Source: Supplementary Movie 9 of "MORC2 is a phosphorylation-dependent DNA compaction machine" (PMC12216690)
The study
The authors purify human MORC2 and altered versions of it from insect cells and test, with structural, biochemical and single-molecule methods, how the protein interacts with DNA and which of its parts matter.

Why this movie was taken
It belongs to a set of single-molecule assays comparing MORC2 versions. No cells are present. A 48.5-kbp lambda DNA molecule is tethered by both biotinylated ends to a coated glass surface and stained with Sytox Orange, so grey-level brightness reports DNA; the protein is not labelled. The version here is MORC2 604–1032, a C-terminal fragment lacking the N-terminal ATPase region. In the general protocol, 50 nM protein is flowed in at 20 µl/min for up to 3 min; when it arrives on this clock is not stated. Single panel, one elongated DNA molecule, HILO 561-nm excitation. The printed clock runs from 00:00 to 04:59 (apparently min:s). Scale bar 1 µm.

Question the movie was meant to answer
Does the distribution of DNA signal along the tethered molecule change during exposure to this fragment, and if so, how and when?

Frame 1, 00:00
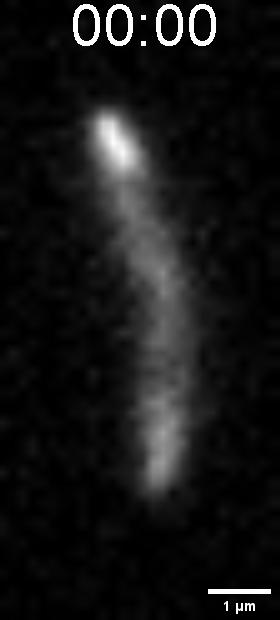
A single lambda DNA molecule is held by both biotinylated ends and fluctuates thermally between its anchors. They sit about 6 µm apart, against a contour length of roughly 16 µm for 48.5 kbp, so the DNA is slack, with ample spare length for a protein to gather into loops or clusters. Sytox Orange intercalates along the duplex, so local brightness roughly reports how much DNA lies there.

MORC2 is known from other work to help silence chromatin with the HUSH complex; its N-terminal GHKL ATPase dimerises when it binds ATP. The 604–1032 fragment lacks that module but keeps the C-terminal region, including a chromo-like domain and a coiled coil. The experiment therefore asks whether this part alone can bind, bridge and condense DNA. Compaction would concentrate signal into foci and deplete the DNA between them.

At present most of the molecule is extended and mobile: its middle is dim, broad and gently bowed, as expected where the DNA swings farthest from its anchors. The distribution is already uneven, however, with a dense segment about 1 µm long at one tethered end and a weaker enrichment at the other. That dense segment could be early protein-driven clustering, or slack DNA held near the anchor. Because the fragment is unlabelled and its arrival unstated, this frame cannot tell which.

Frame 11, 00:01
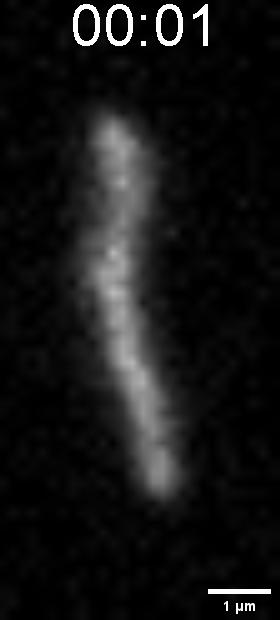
The dense DNA at the tethered end has come apart, and the molecule has returned to a nearly even spread between unmoved anchors. The segment first drew in to a rounder, brighter spot at the anchor while the adjoining DNA stayed dim. By 00:01 the spot is gone and the middle is clearly brighter. This opposite change suggests that the same DNA moved from the end back along the tether, rather than the dye bleaching or the strand breaking.

Dispersal in about a second or less shows that whatever gathered this DNA did not lock it in place. Slack coiling by thermal motion, perhaps pushed by flow, could do this; so could weak, short-lived bridging by the fragment, which the unlabelled protein leaves untested. Stable clustering, one reading of the first frame, now looks less likely. The middle also swings to the other side and looks narrower, so it remains mobile, with no persistent compaction yet.

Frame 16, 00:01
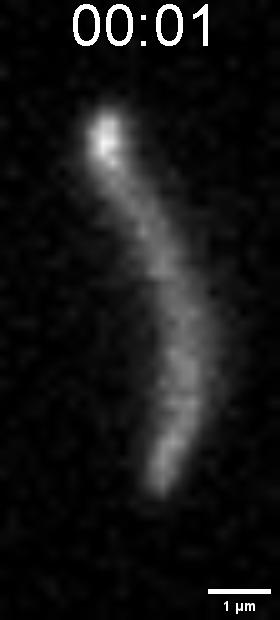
The slack DNA has gathered again at the same tethered end, less than a clock second after it was spread out. A compact, bright spot about half a micrometre across sits at that anchor, while the middle of the molecule has dimmed and bowed to the opposite side. Loss in the middle alongside gain at the end again fits DNA shifting along the tether, although the middle may also look dimmer because it swings out of focus.

The DNA is therefore exchanging slack back and forth rather than compacting progressively. Lambda DNA this loosely held is known to rearrange within fractions of a second, so thermal coiling could explain it. The return to the same end, however, hints at a local bias, perhaps flow, surface contact near the anchor or a few weak, short-lived bridges made by the fragment. Only a spot that persists while the rest stays depleted and moves less would favour stable protein-driven compaction.

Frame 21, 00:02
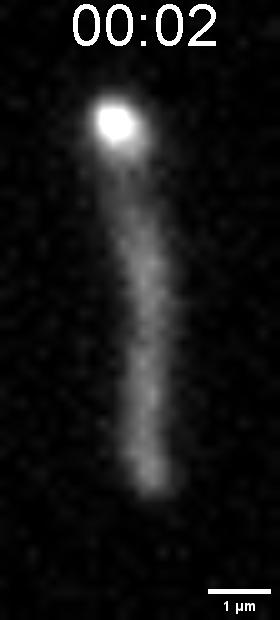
The DNA has packed more of its slack into the cluster at the same tethered end, which is now rounder and the brightest seen so far. The stretch next to the cluster has dimmed and the tether runs straighter, having lost its bow, so the cluster is probably drawing in neighbouring DNA and leaving less free length to swing. The far half keeps roughly its earlier brightness, so depletion is local rather than spread along the whole molecule. The spot is saturated, so its DNA content cannot be judged from brightness.

The tether is still broad and blurred, as expected for DNA that keeps fluctuating, so most of it remains uncompacted. Growth at a site that has already gathered DNA twice strengthens the case for a local bias, possibly bridging by the fragment. However, a similar cluster dispersed within about a second, so thermal coiling, flow or surface contact near the anchor remains possible until this one proves to last.

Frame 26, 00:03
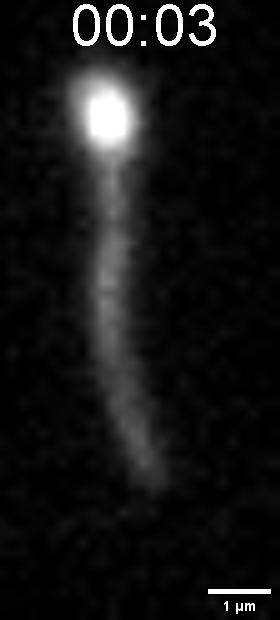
The DNA is probably now being swept by buffer flow toward one anchor. In about 0.6 s the DNA signal beyond the first micron falls by roughly a third, along the whole tether, while the end cluster gains at least as large a share and saturates. The far half and far end dim together, so slack is drawn from the entire molecule. This revises my earlier reading that depletion was only local.

The bright core is longer, and a fainter lobe bulges past the anchor, away from the rest of the molecule. Overhang is what flow along the tether toward this end would produce, with slack streaming around the anchor as loose loops rather than packing into a tight particle. In companion recordings with five other MORC2 versions, DNA is likewise pushed to one end within the first few seconds, so a flow cause is more likely than bridging by this fragment.

The tether has bowed to the opposite side, so its straightness at 00:02 was a passing fluctuation. Outside the cluster the DNA remains mobile, and stable compaction is unproven.

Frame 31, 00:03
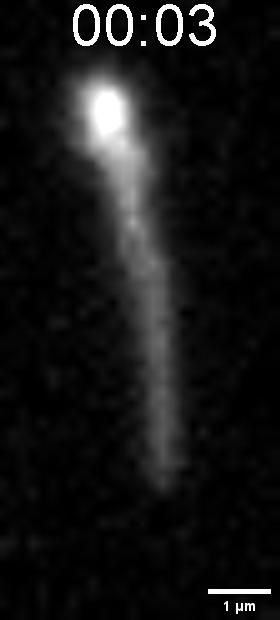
The DNA loosens its end cluster without giving its slack back. The saturated core narrows and the lobe past the anchor shrinks, just as the adjoining micron or so becomes brighter and thicker, tapering away from the cluster. Yet the end region as a whole keeps its signal, and the far half stays as dim as it was at 00:03. Loops have therefore probably slid from the core into the neighbouring stretch, while the slack stays gathered near the same anchor.

This is how a loose coil held by flow would behave: the push keeps slack at one end, and thermal motion reshapes it within fractions of a second. The smaller overhang is a change of shape and does not by itself argue against flow. The tether has also swung to the opposite side within this clock second, so the DNA outside the core remains free to fluctuate.

Weak bridging by the unlabelled fragment could still contribute, but nothing here requires it, and such rapid reshaping argues against irreversible compaction so far.

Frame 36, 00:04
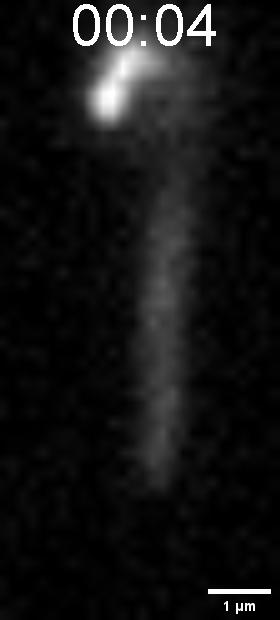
The DNA cluster has unfolded into a hook-shaped loop. From the spot that stays at the anchor, a bright arm about a micron long runs outward past it, then fades as it curves back toward the dim tether. The dense core has narrowed and lost most of its saturation, while the tether beside the anchor has swung away and dimmed. Much of the cluster was therefore probably slack folded back on itself, not a tightly condensed particle.

A faint, diffuse link seems to join the hook to the rest of the molecule, and the far end has not recoiled, so breakage is unlikely. The link may be blurred by fast motion or out of focus, and the total DNA signal dips briefly, as it would if part of the loop had left the focal plane.

A loop carried past its own anchor and doubling back is what flow toward this end should make; in a companion recording with MORC2 N39A, the DNA is held in a similar hook for more than a minute. The remaining spot may be surface contact or weak bridging by the unlabelled fragment, but stable compaction is not evident.

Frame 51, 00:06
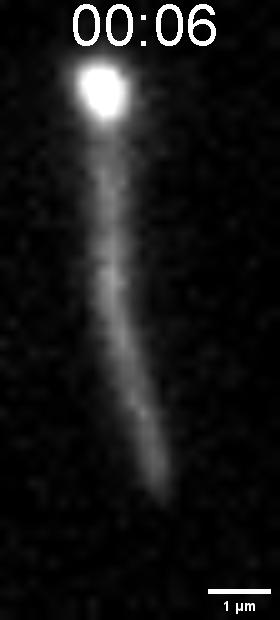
The DNA has folded its loop back into a compact cluster at the same anchor. The hook first shortened into a wedge, still within clock second 00:04, with the tether leaving from its outer side. It rounded up by 00:05 and remains saturated at 00:06, larger than the hook's core but smaller than the cluster at 00:03. The tether now runs continuously into the cluster, confirming that the strand is unbroken.

The cluster and tether have both brightened, and the molecule's total signal is back to its level before the hook. Some DNA was therefore probably out of focus or motion-blurred in the hook.

The cluster's centre lies roughly half a micron beyond the anchor, on the side away from the tether, as slack pressed past its tether point by flow would. The tether looks narrower at 00:06, perhaps because it is under some drag, but it still swings and bows to the opposite side, so free length remains. Re-gathering after unfolding favours a persistent push toward this anchor; reversible bridging by the unlabelled fragment is not needed to explain it.

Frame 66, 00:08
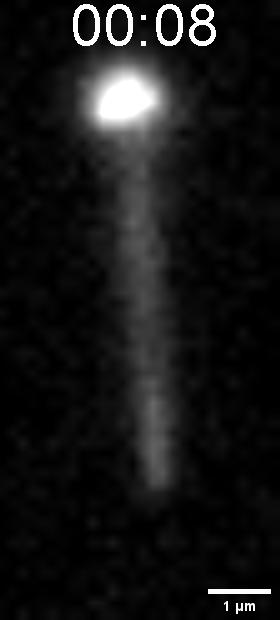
The DNA cluster now holds together as one body and has stayed compact since about 00:05, its longest run without opening out or dispersing. It also moves as a unit: it shifts about 0.3 µm toward the middle of the molecule by 00:07, then swings sideways by 00:08, carrying the adjoining tether with it while the far anchor stays put. It therefore probably sits on a short, flexible leash of DNA, so firm adhesion to the glass, which I had kept as an explanation, is now less likely.

The tether has dimmed along most of its length since 00:06 and straightened after one more bow, consistent with further slack entering the cluster. The saturated core hides any matching gain, and focus could contribute to the dimming. The core's outline still changes from round to elongated, so the coil remains deformable.

Slack held by flow at the end of a short leash would stay together and wander in just this way. Cohesion over a few seconds is therefore not evidence of bridging by the unlabelled fragment; that would need a body that survives when the push stops.

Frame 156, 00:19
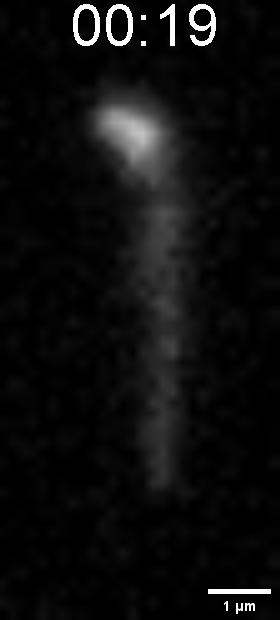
The DNA loses about two fifths of its dye signal over these eleven seconds, while its slack stays at the same end. The fall runs through cluster and tether alike and is steepest from about 00:11 to 00:14, so DNA moving from one to the other cannot explain it. It is also too sustained for focus or blur. SYTOX Orange unbinds readily, and salt shifts the unbinding of such dyes (PMC4557362), so the incoming solution has probably arrived and lowered dye occupancy. Similar early falls occur in several companion recordings with other MORC2 versions, so the loss is not specific to this fragment; bleaching may add to it.

Meanwhile the cluster keeps reshaping. It turns diffuse late in 00:08, is compact again by 00:09 to 00:11, and at 00:13 opens into an arm reaching past the anchor, with the adjoining tether almost invisible. It is diffuse at 00:16, a small bright spot at 00:17, and by 00:19 a wedge trailing into the tether, its centre about 0.4 µm nearer the molecule's middle. A coil that reopens within a second is mobile slack pressed against one end by flow, not a condensed particle.

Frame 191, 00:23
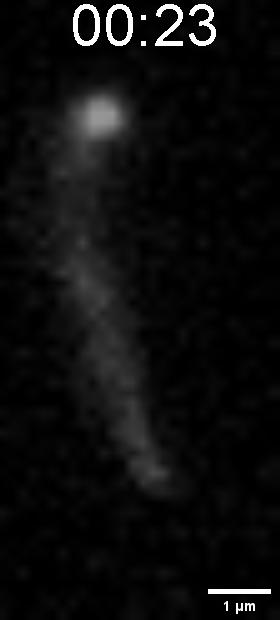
The DNA keeps cycling between a compact coil and an open one at the same end, with no net progress toward compaction. The wedge rounds up again within clock second 00:19 and stays compact at 00:20. By 00:21 it opens into an arm just over a micron long that slopes into a brighter adjoining tether, then it re-gathers over 00:22 to 00:23. Slack is therefore shuttling between coil and tether within a second or so. This opening runs inward rather than past the anchor, so thermal motion still reshapes the coil while flow, the likelier cause, decides which end it occupies.

By the end the tether bows by about 0.8 µm, showing that ample free length remains outside the cluster. This favours thermally mobile DNA, with at most short-lived bridging by the unlabelled fragment.

The molecule's total signal is still drifting down, but more slowly than before 00:14. The background does not dim with it, so this is a real loss of bound dye or of fluorescence rather than a change in display. The coil's lower brightness now therefore does not mean that it holds less DNA.

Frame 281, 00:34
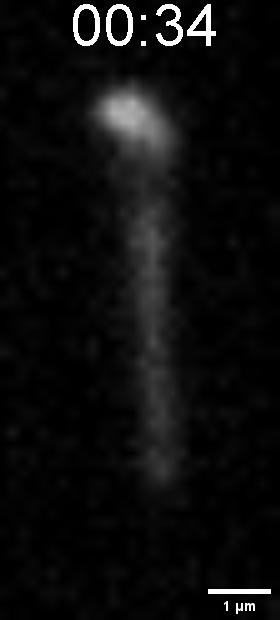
The DNA keeps its end cluster through these eleven seconds, but the cluster continues to loosen and re-gather rather than setting into a fixed particle. It is small, with a diffuse halo, at 00:25 to 00:27, while the adjoining tether almost disappears. By 00:29 it is broad and compact, joined to a sharper, S-shaped tether. At 00:31 it stretches into a wedge, and a faint second enrichment appears about 2 µm along the molecule. It does not stay there: at 00:33 the tether is first even, then carries another faint patch about 1.2 µm along. These are probably passing loops or packets of slack rather than stable bridges made by the fragment. By 00:34 the cluster opens again into a sloping lobe.

The total DNA signal has levelled off at a little under half its starting value. A loss that slows and stops fits a new dye balance after solution exchange better than steady bleaching.

The tether is straighter at 00:33 to 00:34 than at 00:23, but earlier straight spells were brief. A cluster that always sits at this end while its shape never settles fits slack held by flow, and argues against stable compaction.

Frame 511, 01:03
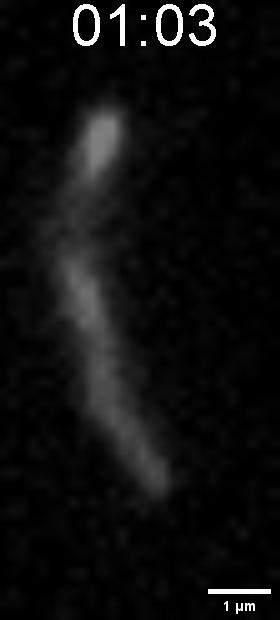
The DNA keeps its end cluster until about 01:01, then within a second or so begins paying the slack back into the tether. From 00:34 to 01:01 the cluster never leaves this end, but it keeps reshaping: round at 00:44 and 00:53, haloed or lobed at 00:51 to 00:56, stretched sideways at 00:59. At 01:02 the end region abruptly loses more than a third of its signal while the far two thirds of the tether brighten. By 01:03 the cluster is a narrow body about 0.4 µm nearer the molecule's middle, the tether is about twice as bright as at 01:01, and it bows by almost 1 µm.

Loss at the end, gain along the tether and a larger bow, with the total signal unchanged, show real slack transfer. The most likely cause is that flow stopped: in companion recordings with MORC2 1–603 and S87A the DNA is also let go from one end at about one minute, which different proteins would not time alike. The body now sits inside the anchor rather than beyond it, as expected once nothing presses it outward.

If the fragment bridged any of this DNA, its links did not hold the slack against thermal motion.

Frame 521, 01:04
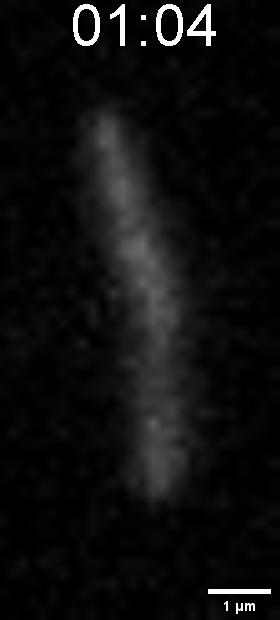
The DNA completes its release from the end, and the slack that was gathered there for about a minute now spreads along the whole tether. The last of the narrow body at the anchor vanishes first, while a broad, diffuse swelling appears roughly 2 µm along the molecule. That swelling then flattens out, and the far end becomes broader and slightly denser. This order suggests that a packet of slack slid away from the anchor and relaxed along the strand, as a loose polymer would. The tether also flips its bow to the opposite side, so it remains mobile throughout. Counting from the first loss at 01:02, the whole relaxation takes about two seconds.

No dense remnant stays at the anchor or elsewhere, so whatever held the slack was fully reversible. Stopped flow explains this best. It is also an informative test: in companion recordings, wild-type and phosphodead MORC2 have by this time left compact bodies on the DNA. After a minute that probably included protein arrival, this fragment has left no bridge strong enough to keep the gathered strands together.

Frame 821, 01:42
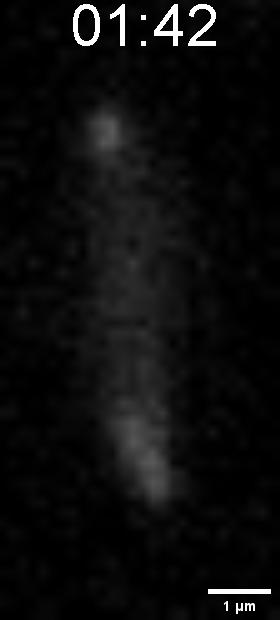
The DNA no longer keeps an end cluster, and its slack wanders along the whole strand. A compact spot flickers at the formerly clustered anchor at 01:06, 01:09 and 01:14, each gone within about a second. From 01:11 to 01:23 loose enrichments lie mostly 2 to 3 µm from that anchor, the densest about 2.3 µm along at 01:16; their place shifts from one moment to the next, so they are probably several short-lived packets rather than one drifting body. By 01:29 the tether is narrow and nearly even, so no lasting bridge formed there. The far end gathers slack too: a compact spot sits at that anchor at 01:39 and has opened into a slope within the same second.

At 01:42 the middle is dim and over 1 µm wide, probably because slack DNA is swinging quickly or out of focus, while both ends look denser. DNA near an anchor moves less, which alone can make it look brighter.

With the push gone, dense patches form anywhere and last about a second, as expected of slack DNA. If the unlabelled fragment is bound, it is not visibly compacting this molecule.

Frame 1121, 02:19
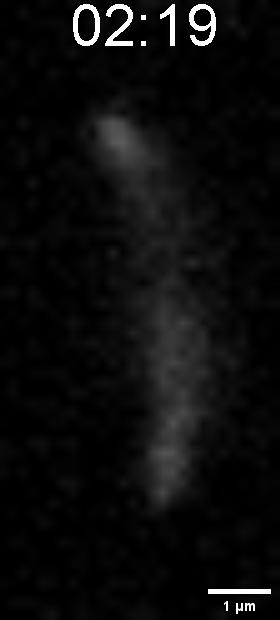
The DNA keeps redistributing its slack without building a lasting cluster. At 01:48 the strand is narrow and continuous, with a modest enrichment about 1 µm long at the formerly clustered end. A small dense patch lies about 1.5 µm along at 01:54, and by 02:00 a broader one spans roughly 1.5 to 3.5 µm. This could be one packet of slack sliding inward, but DNA rearranges too fast between these samples to be sure. By 02:07 no patch remains and the middle is almost invisible while both ends stay distinct, which supports reading the denser ends at 01:42 mainly as anchored DNA that moves less.

The middle returns by 02:13, bowed by about 0.8 µm, so the strand is intact and still has free length. At 02:19 slack lies mostly in the far half. Any bridging by the unlabelled fragment remains too brief to hold DNA together, and thermal motion is enough to explain these shifts.

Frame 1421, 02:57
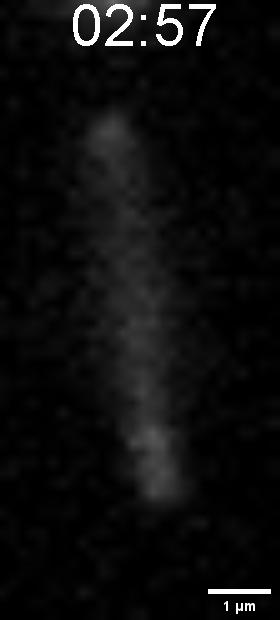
The DNA remains an extended, mobile coil, and its slack keeps spreading and gathering without any patch setting into a cluster. At 02:25 to 02:32 the strand is dim and its middle over 1 µm wide, then by 02:44 it is narrow, brighter and nearly continuous. Dye loss alone would not reverse like this, so the dim spells are probably DNA swinging fast or out of focus.

Loose slack lies about 3 µm from the formerly clustered anchor at 02:38, with the tether bowed by roughly 0.4 µm, and again slightly farther along at 02:50. By 02:57 the middle is nearly even and straight, and the far micron is modestly denser. Similar far-end enrichments have come and gone, so this is not yet a stable focus.

The original cluster has not re-formed at any sampled moment, which further weakens the idea of a lasting bias there. The unlabelled fragment could still bind without bridging: Sytox signal would reveal compaction, not simple binding.

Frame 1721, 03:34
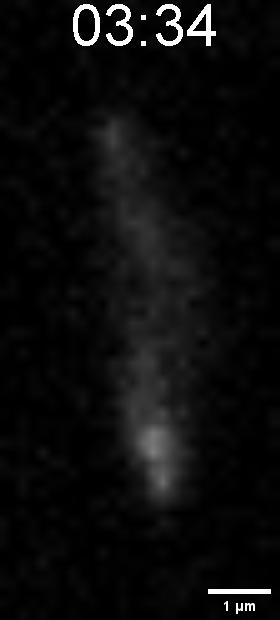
The DNA now gathers slack more often at its far end, but not in a stable focus. The formerly clustered anchor still collects slack for moments: a compact spot appears there at 03:00, is gone within a second, and returns at 03:03. By 03:09 a loose enrichment lies nearly 2 µm along the strand instead. My last note therefore discounted that site too strongly.

From about 03:15 the last micron at the far end holds on average a fifth of the DNA signal, slightly above the sixth or so it held before. It flickers all the same: at 03:18 the densest patch lies about 1.6 µm short of the far anchor, a compact spot sits at that anchor from 03:20 to 03:23, and it has weakened by 03:25. By 03:34 the far end is the brightest part of the molecule, with two peaks about 0.7 µm apart, while the middle is dim and broad.

The middle bows by about 0.5 µm to one side at 03:28 and to the other at 03:34, so free length remains. Visits to both ends fit thermal exchange, perhaps with slight residual flow; weak bridging by the unlabelled fragment would require one enrichment to persist.

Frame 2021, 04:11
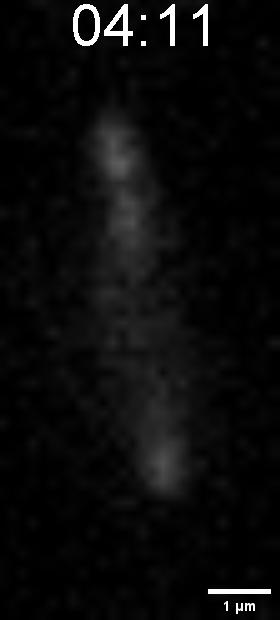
The DNA has let go of its far-end enrichment and is again gathering slack at the originally clustered anchor, but only in spells. The two dense peaks seen at 03:34 are lost within about a second, so that enrichment fails the persistence test for stable bridging. A compact spot then flashes at the original anchor at 03:41 and recurs at 03:51, 03:58 and 04:05. Between these times it loosens, and at 03:58 to 03:59 it fades clearly within about 0.6 s. By 04:11 it has opened into two loose patches over about 2 µm.

From about 03:38 this end micron holds on average a little over a fifth of the DNA signal, against roughly a sixth to a fifth over the previous two minutes. The bias is real but slight, far below the half or so gathered there in the first minute, and it now lies at the anchor rather than overhanging it. The spot never stays continuously visible for more than a few seconds.

Slight residual flow, anchor contact or brief bridging by the unlabelled fragment could each contribute. The middle still bows by up to about 0.6 µm and is often dim and broad, so free length remains, and no lasting compaction is visible.

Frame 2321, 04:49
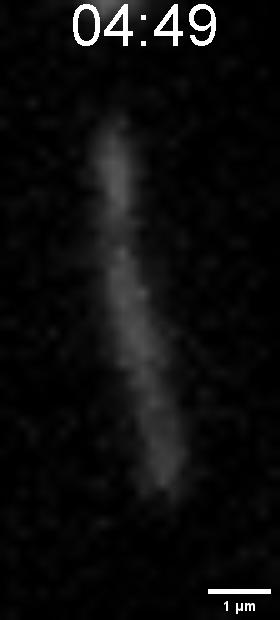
The DNA keeps a slight preference for its originally clustered anchor but still does not lock slack into a focus. A compact spot shows there in roughly half the moments, for example at 04:21, 04:26 and 04:30, and is strongest at 04:40 to 04:41, when it is the brightest enrichment of the last several minutes. It then disappears in about 0.6 s: by 04:42 that end is dim and the slack lies farther along the strand. At 04:43 a patch sits about 2.3 µm along, and by 04:49 the signal has relaxed into a low, broad distribution.

So complete and rapid a loss is hard to reconcile with a protein-bridged particle, and is what a chance coil of slack should do. The end preference could come from slight residual flow, contact near the anchor or short-lived bridging by the unlabelled fragment, which the movie cannot separate.

The strand swings as widely as before, bowing by about 0.75 µm at 04:25 and nearly 0.9 µm at 04:33. The fragment is therefore not taking up the spare length or visibly damping the motion. With the anchors unmoved and no lasting focus, stable compaction is still absent; binding without bridging remains possible.

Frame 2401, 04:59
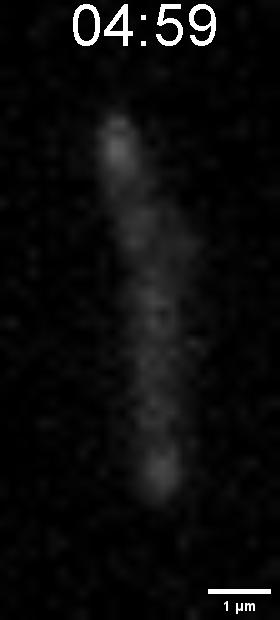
The DNA ends the recording as an extended, mobile strand that gathers slack only briefly. From 04:49 to 04:51 the originally clustered end is slightly denser, with its peak a few tenths of a micron inside the anchor. The strand is narrow and nearly even at 04:52, a loose patch lies in its far half at 04:55, and a compact spot forms near the old anchor at 04:56. The spot loosens within the same second as the middle snaps across to the opposite side, bowing by 0.6 to 0.7 µm at 04:56 to 04:57. By 04:58 the strand is straight again, and by 04:59 its middle is dim and broad, with modest density at both ends.

Over five minutes the DNA was strongly redistributed once, when its slack was pressed against one anchor for about a minute and then let go; every later enrichment was weaker and brief. This molecule therefore shows no stable compaction by the C-terminal fragment. In other work the strongest DNA-binding site of MORC2 (residues 704–761) lies within this fragment, and the third coiled coil dimerises (PMC11879086), so binding is plausible here. Binding without holding strands together, or short-lived bridging, cannot be excluded.

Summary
A slack lambda DNA molecule, held by both ends just under 6 µm apart, had its spare length pushed to one anchor for about a minute, let go, and then fluctuated freely for four minutes without setting into a compact state. Sytox Orange reports where the DNA lies; the MORC2 fragment itself is invisible. In the first seconds slack came and went at one anchor. From about 00:03 to 01:01 roughly half the DNA signal sat at that end, often overhanging the anchor, while the coil kept opening into arms, hooks and wedges. Between 00:08 and 00:25 the whole molecule lost over half its dye signal. At 01:02–01:04 the slack ran back into the tether in about two seconds, leaving no remnant. Afterwards enrichments at either end or along the strand lasted about a second, at most a few, with slight preferences for the far end (about 03:15–03:34) and then the original anchor (from about 03:38). At 04:59 the molecule was still extended and mobile.

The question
Yes, the distribution changes, but reversibly, and the large change is best explained by buffer flow. DNA concentrates at one anchor from about 00:03 to 01:01 and is released at 01:02–01:04. Companion recordings with other MORC2 versions show the same sweep to one end within seconds of starting, and MORC2 1–603 and S87A show the same release at about one minute, so the timing belongs to the experiment and not to this fragment. Those recordings also show what compaction looks like: the wild type gathers most of its DNA into a compact body by about 00:36 that then stays put, and the phosphodead version sets into several fixed foci. Here nothing comparable remains after the release: the densest 0.8 µm holds about 17% of the signal, its position changes from moment to moment, and the strand swings as widely at the end as after the release. The movie thus clearly shows no lasting compaction of this molecule. It does not mark when protein arrived, shows one molecule, and cannot exclude binding without compaction.

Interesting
First, the fragment probably can bind DNA, yet holds nothing together. Other work places the strongest DNA-binding site of MORC2 at residues 704–761 and shows that coiled coil 3 dimerises (PMC11879086); both lie in this fragment. A DNA-binding dimer with no lasting effect suggests, tentatively, that stable compaction also needs the N-terminal ATPase part, for example to close a clamp around DNA. Labelled fragment, or a higher concentration, would show whether it was bound here.

Second, the halving of the dye signal from 00:08 to 00:25 is clear. It affects cluster and tether alike, then levels off, while the background hardly changes, so neither a display change nor steady bleaching explains it well. It may mark arrival of the injected solution: SYTOX Orange unbinds readily and salt shifts the unbinding of such dyes (PMC4557362), and several companion recordings dim similarly. Dye displacement by bound fragment is possible but not specific. A buffer-only injection would test this.

Third, the slight late preference for the original anchor, a little over a fifth of the signal in that micron from about 03:38, is real but weak. Its brightest spot, at 04:40–04:41, vanished in about 0.6 s, unlike a bridged focus. Residual flow, surface contact or brief bridging could cause it; repeats with flow direction reversed, with and without protein, would separate these.

